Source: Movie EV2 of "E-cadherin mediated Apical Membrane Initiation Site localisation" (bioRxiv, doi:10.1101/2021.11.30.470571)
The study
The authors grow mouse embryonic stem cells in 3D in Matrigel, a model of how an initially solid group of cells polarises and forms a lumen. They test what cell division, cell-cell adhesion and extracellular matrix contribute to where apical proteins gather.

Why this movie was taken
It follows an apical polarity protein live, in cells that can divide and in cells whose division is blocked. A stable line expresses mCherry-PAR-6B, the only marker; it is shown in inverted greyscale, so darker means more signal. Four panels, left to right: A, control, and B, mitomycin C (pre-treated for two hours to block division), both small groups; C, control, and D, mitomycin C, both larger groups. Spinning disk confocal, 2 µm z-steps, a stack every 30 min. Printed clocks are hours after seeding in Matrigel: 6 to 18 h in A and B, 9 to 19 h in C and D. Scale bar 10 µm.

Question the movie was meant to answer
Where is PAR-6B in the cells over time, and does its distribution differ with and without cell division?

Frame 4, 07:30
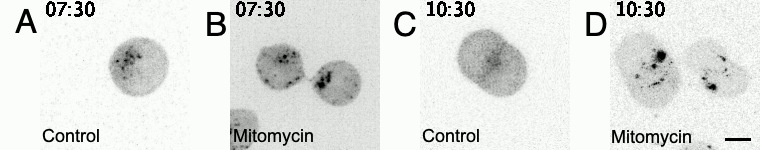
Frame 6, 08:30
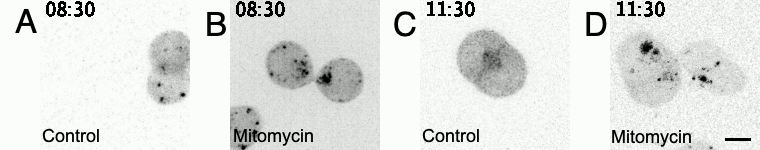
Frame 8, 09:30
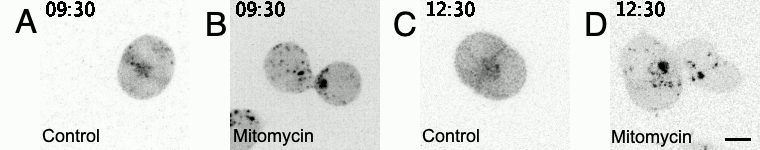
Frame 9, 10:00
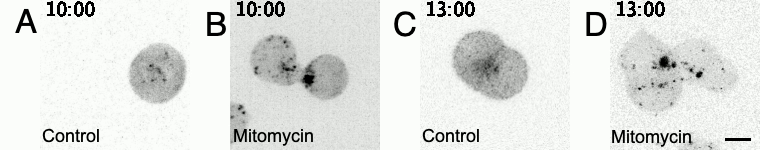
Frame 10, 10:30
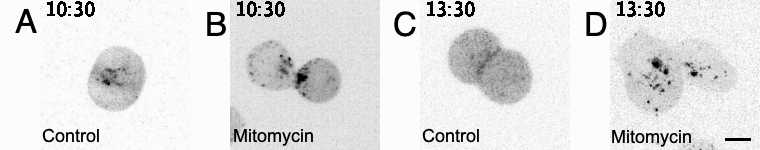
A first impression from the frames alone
PAR-6B puncta persist close to division in one control, while the contact patch disperses before division in the other. Seen: the small control cell is round with compact bright puncta in a larger and a smaller group at 08:00, and two lobes are present at 08:30. The larger control doublet loses its granular contact patch at 13:30, leaving an even cytoplasm and a thin interface line, and has four lobes at 14:00. Known: trafficking and polarity complexes are often remodelled in mitosis. Inference: PAR-6B may have two pools, an organelle-bound one carried through division and a contact-associated one released by the cell cycle. The notes treat each event separately. At 30 min sampling, the 08:00 cell may not yet have been in mitosis.

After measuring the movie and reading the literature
PAR-6B patch disperses briefly before one doublet divides
In one stem-cell doublet the central cluster of the polarity protein PAR-6B is gone half an hour before four lobes appear and then re-forms, while a lone cell keeps bright dots as it divides but also loses some clustered signal, so the film does not show two separate pools of the protein.

The tests this idea needs most cannot be run on this film. There is no DNA, spindle or Golgi marker in the live cells, images are 30 minutes apart, and there is one lone cell and one doublet. Whether PAR-6B has an organelle-bound pool and a contact-bound pool therefore stays open.

What the first reader saw is there. The lone control cell at 08:00 is round with seven bright dots in two opposed groups, and dots are still present at 08:30 as it cleaves. They are followed only that far: the dot fraction falls from 0.038 at 08:00 to 0.0065 at 09:30. In the doublet the granular patch drops by 76-77% between 13:00 and 13:30 by two measures, leaving a thin interface line, and four lobes are visible at 14:00. Total signal and area rise, so the doublet did not leave the stack.

The two examples are not clean opposites, nor are they shown to be the same. The lone cell also loses clustered signal: 70% by a filter that removes dots, but only 30% without it, reaching 62% by 08:30 in a frame cropped at the edge. Gathering its own dots together on the computer nearly restores the earlier unfiltered value but not the filtered one. Part of its change can thus be dots moving apart. The doublet had essentially no dots of this kind before division, so it cannot show whether they dissolve; dots at 0.4x brightness or less would have been missed.

Deep falls are not exclusive to division. Of three falls to 0.30 or less in 84 intervals, two are at divisions and one is in the daughters at 10:00 without one. Among non-dividing cells, D never falls below 0.82, and B reaches 0.44 with a cell out of view and 0.48 in one cell by the filtered measure.

My best account, inferred, is that clusters loosen around division to different degrees and that the examples started with different contents (40%).

The paper prints both sequences in Fig 2D, labelling the doublet 30 minutes earlier than the movie. It says that puncta move to the abscission plane and excludes mitotic cells from quantification. Its extra controls include two lone cells without clear dots at 06:00. Nearest in print, kidney cysts carry apical vesicles through the first division to the bridge. What is left as new is one doublet's brief loss of its cluster. Imaging every 2-3 minutes with DNA and Golgi markers would decide.

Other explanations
1. Unequal starting content, expression and display contrast explain the whole A/C difference, with no pool biology (25%). For: C has almost no A-like dots beforehand; in Appendix Fig S2D two of four control examples are lone cells without clear dots at 06:00, and one lone cell has a cluster. Against: does not explain C's own loss and return.

2. Projection, rotation or 2 um z-sampling (22%). For: A at 10:00 falls to 0.11 and recovers in 30 min with no division; B loses a cell from view. Against: C's total and area rise and its interface stays sharp.

3. First reader's two pools: organelle-bound dots carried through, contact-bound patch released (13%). For: dots present in A at cleavage, patch lost in C. Against: 1 cell versus 1 doublet; A, with no visible neighbour, also loses some clustered signal; C's thin line at the contact stays. Not excluded.

Sub-idea for A at 08:00: opposed dot groups at spindle poles, as reported for RAB5 vesicles (PMC6163544, abstract only). Untested.

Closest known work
Nearest: PMC4822036 (opened), MDCK cysts: podocalyxin at the plasma membrane and on vesicles in the first metaphase, in recycling compartments at telophase, then at the intercellular bridge; these vesicles also carry aPKC, Cdc42, Crumbs3. Same: apical cargo stays punctate through division and is delivered to the cleavage site. Differs: marker and cell type. Left as new: only one doublet in which PAR-6B's cluster is lost and re-forms.

PMC9753465 (opened): published source; same puncta statement.
PMC7211019 (opened): fly neuroblast Par puncta grow to metaphase and break up from anaphase; cell-cycle dependent, opposite timing, cortical.
PMC8245128 (opened): worm intestine PAR-6 stays apical in mitosis; compare C's remaining line.
PMC5300053 (opened): mouse blastomere apical domain recruits a spindle pole and is differentially distributed.
PMC6163544 (not opened, abstract): RAB5 vesicles at spindle poles.

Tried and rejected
- My earlier claim that both controls behave the same (70% and 76% loss): narrowed, because without the spot filter A falls 30%, then 62% cumulatively, against 77% in C.
- My earlier claim that A's dots persist: narrowed to 08:00-08:30.
- My earlier claim of re-formation in 30-90 min: kept for C only.
- No comparable haze fall in non-dividing cells: qualified; one B cell reaches 0.48 in haze though 0.86 in excess.
- Loss from the stack as C's cause: rejected.
- Fall unique to mitosis: rejected by A at 10:00.
- Daughter shares in A: abandoned, cropped at the edge.
- Automatic lobe count in C at 14:00 failed.

